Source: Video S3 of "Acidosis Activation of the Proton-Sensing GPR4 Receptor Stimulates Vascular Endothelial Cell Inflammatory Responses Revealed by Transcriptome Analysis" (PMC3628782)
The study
The authors expose cultured human endothelial cells to media of different pH and test what acidity, and the proton-sensing receptor GPR4, do to their gene expression and to their interaction with monocytic cells.

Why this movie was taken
It is one of six clips from a parallel-plate flow chamber assay (control-vector or GPR4-overexpressing cells, each at pH 8.4, 7.4 or 6.4). Here a monolayer of human umbilical vein endothelial cells (HUVEC) carrying the empty control vector was kept for 5 h in pH 6.4 medium, then washed once with ordinary growth medium. U937 human monocytic cells (1 million per ml) were passed over it at a wall shear stress of 0.5 dyne/cm2 (0.2 ml/min) and filmed during the 5 min of flow. Single panel, apparently transmitted light; no marker or dye is described for the movie, and the orange tint is not explained. The first video of the set is described as a 15-second clip; this one is probably similar. No clock or scale bar is visible, and flow direction is not given.

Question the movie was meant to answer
How do U937 cells behave as they flow over control endothelial cells pretreated at pH 6.4, and do they interact with the monolayer?

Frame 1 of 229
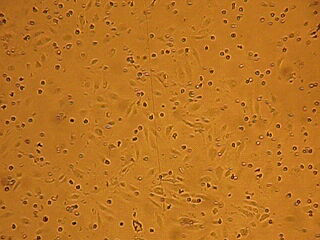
Two cell types meet here under gentle flow: HUVECs, which stand in for a vessel lining, and U937 cells, which stand in for circulating monocytes. In inflamed venules, endothelial selectins catch leukocytes through bonds that form and break quickly, so the cells slow and roll; VCAM-1 and ICAM-1 then hold them through integrins. Acidity may feed into this, because protons activate GPR4, which in other work raises cAMP and adhesion-molecule expression. HUVECs have some GPR4 of their own, so these empty-vector cells test the native response. Five hours at pH 6.4 leaves time for new transcription and protein, and because the acid was washed off, any stickiness now should mainly reflect a lasting change in the endothelium. The shear, 0.5 dyne/cm2, is low and favours capture.

The endothelium appears as flat, faint, elongated cells, clearest in patches; whether the blank areas are bare or just low in contrast is uncertain. Scattered over it are many compact, round, refractile cells, most probably U937, singly or in pairs and small groups. Some are sharp and others blurred, suggesting different heights above the monolayer. Many are therefore near the endothelial surface, but one still cannot separate bound cells from rolling or drifting ones. Some rounded cells could also be detaching HUVECs.

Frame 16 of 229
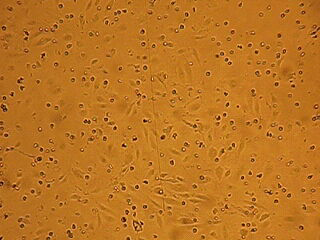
Most of the U937 cells are not held by this endothelium; the flow carries them over it. Single cells and clusters all travel one way while the HUVECs beneath stay put. One irregular clump moves roughly 17 cell diameters at a fairly even pace, with no visible stop, and some single cells travel about twice as fast. If the clip lasts about 15 s and a U937 cell is about 13 µm wide, the clump moves at roughly 200 µm/s. That is nearer to free drift along a wall at this shear than to selectin rolling, which is usually much slower. The spread in speed probably reflects height, since fluid near the wall moves slowest, although brief, weak tethers could slow some cells unseen.

A few refractile cells do hold their place, including an irregular one beside the central HUVECs. These could be firmly bound U937 or rounded endothelial cells. So being close to the surface, as in the first frame, was not evidence of binding.

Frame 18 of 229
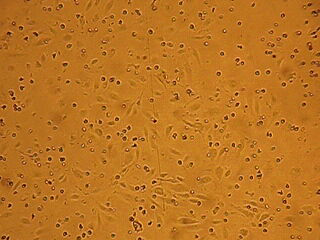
The endothelium holds a minority of round cells while most U937 cells are carried past. Several compact, refractile cells that look like the drifting U937 keep exactly the same place through the interval: two close neighbours, a touching doublet nearby, and a few singles beside or on spread HUVECs. They stay put in the same stream that moves adjacent cells, so they are attached. This strengthens the case for some monocyte adhesion, probably through integrins on endothelial VCAM-1 or ICAM-1, although rounded HUVECs remain possible.

The moving cells advance steadily, the slowest about half a cell diameter per frame and the fastest over two, or very roughly 120 to 450 µm/s if the clip lasts about 15 s. That range fits near-wall skimming up to freer drift higher up. No clear capture or release is visible. The interval is only about 0.13 s, so rolling at a few µm/s would look like arrest.

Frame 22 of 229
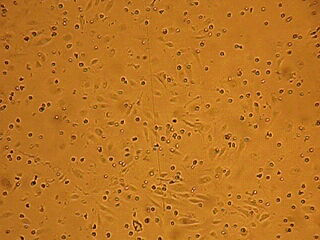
The endothelium now slows one passing U937 cell, the first sign here that free cells can become held. Approaching the rim of a rounded HUVEC at the upstream end of the elongated HUVECs, below the centre of the field, the cell drops from nearly one cell diameter per frame to a standstill over the last two frames, while a neighbour beside it is carried on. Two still frames cannot separate a bond from a collision with the raised cell rim.

Most U937 cells pass without pausing. A compact cell beside a spread HUVEC near the centre does not shift as a faster U937 cell sweeps by at about three diameters per frame, and a touching doublet and scattered singles also hold position. Over these four intervals, about 0.26 s if the clip lasts 15 s, drift faster than very roughly 5–10 µm/s should be detectable in them. That argues against fast rolling but not slow rolling. They are probably held by endothelial ligands, though their molecules and identity are unseen. Without the other pH clips, this cannot be credited to acid pretreatment.

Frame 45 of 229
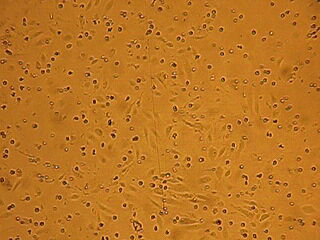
The endothelium captures U937 cells here, and its hold is partly slow rolling. The cell that stopped at the rim of the rounded HUVEC stays for nearly 1 s (if the clip lasts 15 s), then creeps about one and a half diameters over that HUVEC in about a third of a second, roughly 50 µm/s, and stalls again. Stop-and-go at well below the free speed is what short-lived bonds under shear produce. E-selectin is a fair candidate, since acid raised E-selectin and ICAM-1 staining in control-vector HUVECs in earlier work [PMC3217975], but no molecule is visible here, and the HUVEC's height may help.

At the upstream margin another U937 cell comes into view already almost stopped, near a pair of fixed cells. A held cell beside them, still until now, also slips about a quarter of a diameter, so stillness for a second does not prove firm arrest.

Most U937 cells still pass freely. Steady ones as slow as 0.6 diameter per frame, about 120 µm/s, are probably skimming the wall. Several compact cells, including the one beside the central HUVECs, do not move.

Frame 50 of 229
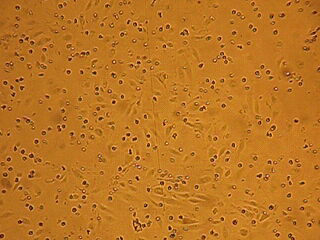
This endothelium slows U937 cells at several places at once. At the tip of a tapered HUVEC upstream of the central HUVECs, one U937 cell drops from about one cell diameter per frame to less than a fifth, from near 200 to roughly 30 µm/s if the clip lasts 15 s, while others pass freely. A second case is weaker: of two U937 cells arriving almost side by side at a thin HUVEC process at the upstream edge, one keeps an even pace while its neighbour falls to less than half its speed for about two frames and drops behind. Weak, short-lived tethers could produce both, but so could bumping a raised cell edge.

The cell stalled on the rounded HUVEC below the centre starts to creep on, at roughly a quarter of a diameter per frame, still far slower than its neighbours. The U937 cell that came to rest near the upstream edge hardly moves. Most U937 cells are still carried past steadily, and the cell beside the central HUVECs and several other compact cells remain fixed.

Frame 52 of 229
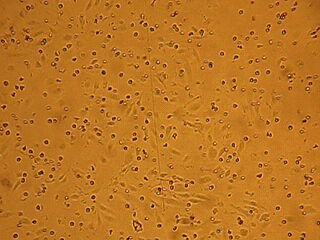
The endothelium is holding a U937 cell back against the stream. At the tip of the tapered HUVEC the slowed cell advances only about a quarter of a diameter in 0.13 s (if the clip lasts 15 s), roughly 25 µm/s, while another U937 cell passes close beside it. A pause this deep and lasting several frames supports a short-lived adhesive bond, although a snag on the HUVEC's edge remains possible. The cell creeping over the rounded HUVEC below the centre also stays slow, at roughly a quarter of a diameter per frame. The slowing seen in the last note was therefore not isolated.

Two other neighbouring U937 cells travel at very different but nearly steady speeds, about two and one diameters per frame, or very roughly 450 and 180 µm/s. That fits cells at different heights in the shear flow better than tethering, and it shows how most cells pass.

A compact cell upstream of the central HUVECs keeps its place throughout. Downstream cells also clear an angular, fixed body, possibly a retracted HUVEC, so those neighbours were passing rather than captured.

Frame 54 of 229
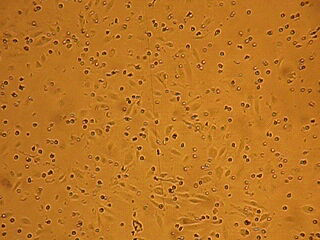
The brief hold at the tapered HUVEC begins to give way: the slowed U937 cell speeds up from about 0.2 to 0.4 diameter per frame as it leaves the tip. A hold that lasts a few frames and then yields fits bonds that form and break within a fraction of a second.

Elsewhere, a passing U937 cell meets one of the cells held on the endothelium. It travels about one and a half diameters per frame toward the fixed cell beside the central HUVECs and overlaps it at the end of the interval, where the pair looks like a single, darker body. In other flow assays, leukocytes can snag on already attached ones, through selectins binding PSGL-1. Here the U937 cell shows no slowing before contact, so it may simply be passing over. Calling this a capture would need it to stay.

Other U937 cells nearby keep even speeds of about 0.6 to 1.2 diameters per frame, roughly 130 to 240 µm/s if the clip lasts 15 s, about what shear alone should give cells skimming the monolayer. A compact cell just upstream holds its exact place while neighbours slide by.

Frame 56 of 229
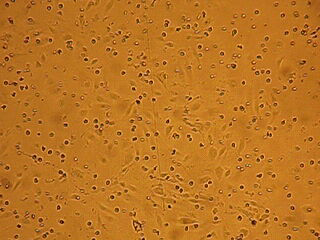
The U937 cell that reached the attached cell beside the central HUVECs is not captured; it clears it within one frame and keeps going. It advances about one and a half cell diameters per frame, the same pace as on its approach, or roughly 280 µm/s if the clip lasts 15 s. A second, faster U937 cell also slips past, at a little over two diameters per frame, and ends up beside the first. The merged body in the last note was therefore overlap, and the attached cell shows no sign here of snagging others. The passing cells may ride just above it, or collide too briefly for selectin–PSGL-1 bonds to form; the frames cannot tell which.

The attached cell itself does not move, nor do a nearby doublet and a few singles, so these passages dislodge none of them. If they are U937, their firm hold is probably integrin-mediated. A cell with a tapered outline, which could suggest a tether, drifts on steadily, so shape alone is poor evidence of adhesion.

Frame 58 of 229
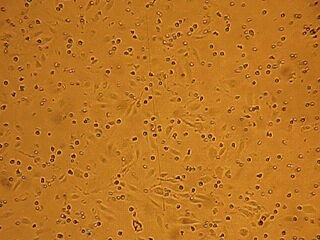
Two passing U937 cells prove not to be bound to each other. They look like a touching pair just downstream of the attached cell beside the central HUVECs, then separate as one advances about one and a half cell diameters per frame and the other a little over two, or roughly 290 and 460 µm/s if the clip lasts 15 s. U937 cells can clump through LFA-1 and ICAM-1, but these probably just overlapped at different heights in the shear flow. Neither slows measurably over the endothelium, which argues against sustained tethering.

The attached central cell stays put, as do a downstream doublet and several singles, so the firmly held minority persists without visible loss. Further downstream, a faster U937 cell, covering about three diameters per frame, comes up just behind another cell that does not move. The two have not clearly touched, and as the earlier overlap showed, such closeness is not capture.

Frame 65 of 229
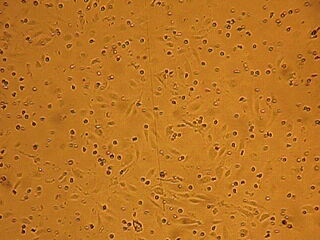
A U937 cell shows stop-and-go interaction with this endothelium. The cell that had stalled on the rounded HUVEC has rolled slowly along the elongated HUVECs, at about half a diameter per frame at first here, and stops again over them for the last four frames. Repeated stops by the same cell, with slow travel between, fit bonds that break and re-form; a height difference alone would not stop it. At one side margin of the field another U937 cell also halts, creeping forward by less than a diameter.

Downstream of the central HUVECs, two compact neighbours hold exact positions, while one U937 cell passes on each side within about a diameter. Both passers keep a nearly constant pace of about 1.2 diameters per frame, or roughly 230 µm/s if the clip lasts 15 s. Stickiness is therefore local, or most passers form too few bonds to slow. A faster U937 cell, at about 2.5 diameters per frame, ends the interval against the upstream member of the pair, which is not yet a capture. The central attached cell, a downstream doublet and several singles also stay put.

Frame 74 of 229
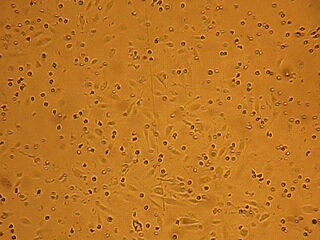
Bonds are breaking and re-forming on this endothelium. The U937 cell that had stopped over the elongated HUVECs lets go and regains about 0.8 diameter per frame, nearly the usual drift. Near the upstream edge, the U937 cell that had rested for almost 2 s (if the clip lasts 15 s) starts to roll, covering most of a diameter at up to roughly 20 µm/s, and a held neighbour slides about half a diameter in the same period. Such speeds are about a tenth of free drift, so bonds must be carrying most of the load. Nearly simultaneous release of two neighbours may reflect collisions in a crowd, or chance.

The attached pair downstream does not recruit: the fast cell that had reached it is past it two frames later at about its approach speed of 2.5 diameters per frame. Another U937 cell runs alongside the fixed doublet, makes it look briefly like a triplet, then leaves without lag. The pair, the doublet and a nearby single stay fixed. Another cell now touches the pair's downstream member, as yet unresolved.

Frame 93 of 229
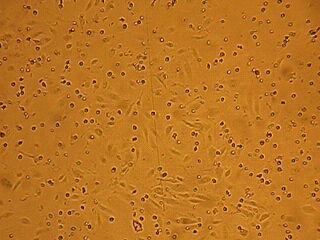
The endothelium stops one rolling U937 cell and briefly catches another. Near the upstream edge, the cell that had begun to roll covers about half a diameter more and comes to rest within the first second (if the clip lasts 15 s). Its neighbour slows almost to a stop, so with two cells already fixed they form a group of four. Rolling that ends in arrest is what strengthening adhesion looks like, probably when further selectin bonds or integrins engage, though neither is visible.

At one side margin, a U937 cell arrives at nearly one diameter per frame, decelerates over about three frames and stops for the rest of the interval, with no visible collision. A cell held at the opposite margin slides slowly away. So single captures and releases do occur, among many free passages.

Downstream of the central HUVECs, a tight doublet and a second, irregular pair do not move. The irregular pair gains and loses companions, and ends inside a new loose group, as yet unresolved; such groups there look like chance crowding. The cell beside the central HUVECs is still there.

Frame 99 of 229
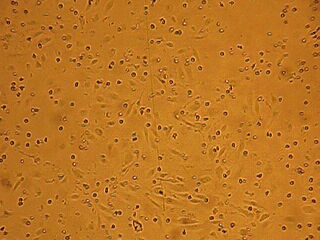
The endothelium lets go of the U937 cell it had caught at the side margin. After about 0.6 s at rest (if the clip lasts 15 s) the cell accelerates over a few frames to about 0.6 diameter per frame by the end. Stopping and then restarting fits a short-lived adhesion better than a change of height, and shows that some captures here do not mature.

The loose group left open in the last note was not recruited: the companions move on and the irregular attached pair stands alone again. Two of those U937 cells keep steady paces, about two and one diameters per frame (roughly 380 and 190 µm/s), and the faster overtakes the slower beside the pair, as cells at different heights would. Another U937 cell crosses the tight fixed doublet, briefly making it look like a triplet, and leaves with no clear loss of speed.

The pair, the doublet, a single slightly upstream of them and the cell beside the central HUVECs all hold position. Groups should therefore not be counted as adhesion unless their members persist or slow.

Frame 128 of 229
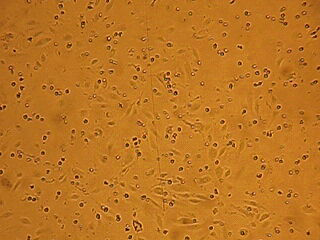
The endothelium captures another U937 cell and keeps it. Beside an angular HUVEC near the centre, a cell comes to rest early in the interval and stays, creeping less than a quarter of a diameter in the next 1.3 s or so (if the clip lasts 15 s). The place may be locally rich in ligand, or the HUVEC's raised edge may help stop the cell.

Near the upstream edge, the group of four round cells holds its arrangement. Two of its members had rolled or slid into place, so at least these are adhering cells rather than HUVECs that rounded up there. Their spacing, mostly without touching, would fit a patch of stickier endothelium, although chance is also possible. A held cell beside a spread HUVEC further along this edge creeps at only about 1 µm/s, so some cells that look arrested are probably crawling or rolling extremely slowly.

The irregular cell beside the central HUVECs, the downstream doublet and several singles stay fixed. New cells crowd the central cell and one of the two compact downstream neighbours, so neither capture nor release can be called there.

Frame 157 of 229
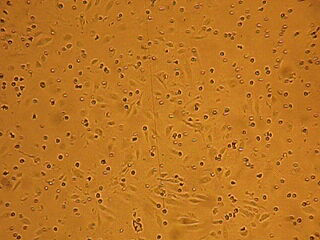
The endothelium lets a captured U937 cell roll onward without losing it. The cell beside the angular HUVEC leaves its place, covers about one and a half diameters in roughly 0.8 s (if the clip lasts 15 s), about 25 µm/s, then almost stops again. Free neighbours go some seven times faster, so bonds or close contact must hold it throughout. This stop, slow travel and second stop is the clearest rolling so far.

The upstream group of four keeps its arrangement. For a 13 µm cell near a wall, this shear gives a drag of roughly 70 pN, a load that usually breaks a single selectin bond within about a second, so several bonds probably share the load in cells that stay put, perhaps including integrins.

Beside the spread HUVECs, the companions leave, one cell stands alone in its original place, and a new group surrounds it by the end. The tight doublet downstream also stays fixed; a cell now touching it is unresolved. Most passing cells still form no effective bond, so starting adhesion looks rarer than keeping it.

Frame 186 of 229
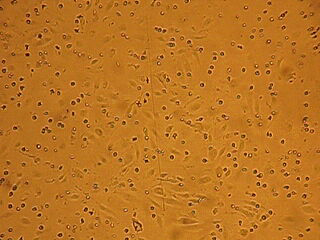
The endothelium both loosens and makes bonds in this interval. A cell held beside a spread HUVEC near the upstream edge rolls about one and a half diameters in about 1 s (if the clip lasts 15 s), roughly 20 µm/s, then stops again. A U937 cell reaching a side margin of the field is abruptly arrested and afterwards creeps. Two more show brief holds: one stops for about four frames over the elongated HUVECs and resumes its earlier pace, and another slows from over one diameter per frame to rest beside the angular HUVEC near the centre, the place that had held an earlier cell. Repeated stopping there supports a local sticky spot, or a raised edge.

The group beside the spread HUVECs further downstream breaks up, leaving the original cell in place, and the cell touching the tight doublet leaves. These contacts were not captures. The doublet, the compact single downstream and the irregular cell beside the central HUVECs hold position.

In earlier work, acid raised E-selectin and ICAM-1 staining in control-vector HUVECs, while VCAM-1 was barely detectable [PMC3217975]. E-selectin could therefore support such rolling, though this is untested here.

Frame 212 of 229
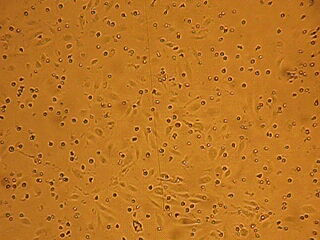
The endothelium releases one U937 cell and slows another. The cell stopped beside the angular HUVEC stays for about ten frames in all, near 0.7 s if the clip lasts 15 s, then regains almost one diameter per frame and is carried off. The cell caught earlier at the same HUVEC is still held downstream of it, rolling at about 6 µm/s. A further U937 cell slows to a near stop at a spread HUVEC downstream of the centre, moves on by a few diameters and slows again beside the next HUVEC. The cell arrested at the side margin creeps about half a diameter. These contacts span brief stops to slow rolling, as expected when few bonds act at once.

The two compact neighbours downstream briefly become the middle of a row of five cells, but four frames later only the original two remain in place. In other flow assays, such strings can form when attached leukocytes catch passing ones through L-selectin and PSGL-1; the row's rapid loss argues against stable secondary capture.

The tight doublet, the compact single and the cell beside the spread HUVECs hold position. Crowding obscures part of the upstream four, so no loss can be called there.

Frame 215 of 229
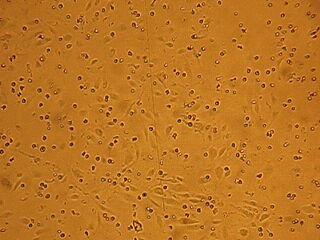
The endothelium nearly stops a U937 cell between two spread HUVECs downstream of the centre: the cell advances less than half a diameter in three frames, while free neighbours pass at about one diameter per frame or more. It has slowed repeatedly on these HUVECs, so weak bonds or the raised cell edges are holding it back.

The group of four upstream cells is intact: with the crowd thinned, each is again visible in its place, so the partial loss of view was crowding. The group has now held for most of the clip, which fits several shared bonds per cell.

Just downstream, a large U937 cell, or tight clump, overtakes a smaller one at a steady two diameters per frame or so. The smaller averages just under one, and at about 180 µm/s (if the clip lasts 15 s) it is probably skimming the wall. They overlap and separate with no clear lag. Another U937 cell leaves the body of the HUVEC with the long process at about three diameters per frame, probably well above it.

The two compact neighbours and the cell beside the central HUVECs also stay put.

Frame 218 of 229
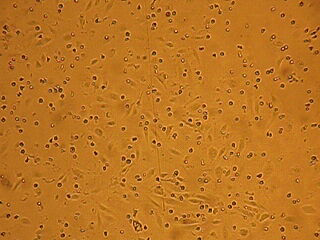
The endothelium gives up the U937 cell it had nearly stopped: the cell moves off from between the spread HUVECs downstream of the centre at about half a diameter per frame, roughly 110 µm/s if the clip lasts 15 s. Two neighbours crossing the same patch advance at about 0.8 and 1.1 diameters per frame, or roughly 160 and 220 µm/s. Theory puts an untethered cell almost touching the wall at this shear near 150–200 µm/s. The slowest is therefore a cell regaining speed after a pause, whereas the other two need no bonds to explain their pace. Another U937 cell crosses the HUVEC with the long process at an even 1.2 diameters per frame.

The attached cell beside the central HUVECs briefly has a dark neighbour and is alone one frame later, so this was another passage. The upstream four, the tight doublet and the compact single stay fixed, and the slow cell downstream of the angular HUVEC hardly moves in 0.2 s. One of the two compact neighbours ends touching another cell, as yet unresolved.

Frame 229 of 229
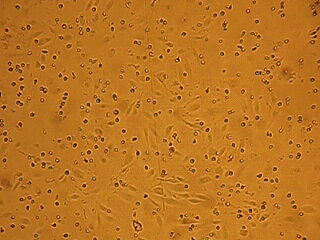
The endothelium loses a held cell as the clip ends. The cell beside a spread HUVEC near the upstream edge, which had crept and rolled along it since the clip began, lets go: over about five frames it accelerates from rest to nearly one diameter per frame and is carried away. Its bonds had resisted this shear for about 15 s (if the clip lasts 15 s), so even a long hold here is reversible. A passing cell lies close beside it just before release, so a collision may have helped.

Other held cells remain. The upstream four, the tight doublet and the irregular central cell keep their places, while the cell downstream of the angular HUVEC and the one at the side margin still creep. Most U937 cells pass freely: one covers about one diameter per frame for 11 frames, roughly 200 µm/s, draws level with a compact cell fixed on HUVECs downstream of centre and passes with no measurable lag. The contact left open beside one of the compact downstream neighbours ends without capture.

Overall, adhesion is started rarely but takes several forms: brief stops, slow rolling and lasting arrest. Ligands and integrin state are unseen, and some unmoving cells may be rounded HUVECs.

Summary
The HUVEC monolayer stands in for a vessel lining, U937 cells for circulating monocytes. Times assume 15 frames per second and speeds a 13 µm U937 cell. Most U937 cells drift past, commonly at about 170–200 µm/s, slow ones near 120 and fast ones above 450, as expected at different heights above the wall. A minority of round cells never move, including the irregular cell beside the central HUVECs, a tight doublet and two compact neighbours. Between these extremes, about nine cells roll slowly or stop and go. One stops on a rounded HUVEC at 1.4 s, creeps along elongated HUVECs, stops again at about 4.1 s and leaves near 4.8 s. One comes into view almost stopped at 2.5 s, rolls at up to about 20 µm/s near 4.8 s and arrests; with a neighbour that slid into place it completes an upstream group of four, lasting from about 5.5 s to the end. Further captures come near 5.7, 7, 11.6 and 12.2 s; the first and last of these end within about 0.7 s. One held cell, after rolling about 20 µm near 11 s, is released at 14.9 s. Other contacts and groups were passing cells. Adhesion is rarely started and, once started, ranges from brief stops to lasting arrest.

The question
Largely answered for behaviour. Most U937 cells do not interact visibly, but a few tether briefly, roll slowly at roughly 1–30 µm/s or arrest. Cells that arrived from the stream are U937; some cells fixed throughout may be rounded HUVECs. Judged the same way, slow or transient holds of at least about 0.7 s numbered 2 in the companion control-vector clip at pH 8.4, none at pH 7.4, about nine here, and dozens in GPR4-overexpressing cells at pH 6.4. That agrees with a 2- to 4-fold rise in static U937 adhesion to control-vector HUVECs at pH 7.0 and 6.6 [PMC3217975]. It favours a modest adhesive effect of acid, but each condition is one short field with no replicate, and native GPR4 was not tested here.

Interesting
1. Stops cluster at particular HUVECs: two U937 cells were caught at the same angular HUVEC near the centre (frames 105 and about 183), and the upstream four sit close together. These could be ligand-rich cells, raised edges that trap, or chance. Confidence is moderate for the repeated stops, low for the cause. Test by mapping all stops over the full 5 min and staining the same spot for E-selectin, ICAM-1 and VCAM-1.

2. Rolling and arrest interchange: held cells rolled after seconds of rest (frames 64–84 and 161–176), and one left after about 15 s (frames 223–229). Few bonds per cell would explain this. E-selectin is a candidate, since acid raised it in control-vector HUVECs while VCAM-1 was barely detectable [PMC3217975]. Confidence is high for the motion, low for the molecule. Test with blocking antibodies to E-selectin, ICAM-1 and VLA-4, and calcium chelation.

3. Held cells did not seed lasting clusters; a row of five dissolved within four frames (before frame 212). Secondary capture through L-selectin and PSGL-1 may be weak here, or passers may ride too high. Confidence is moderate for no stable recruitment, low for the cause. Test with high-speed imaging and PSGL-1 or L-selectin blockade.

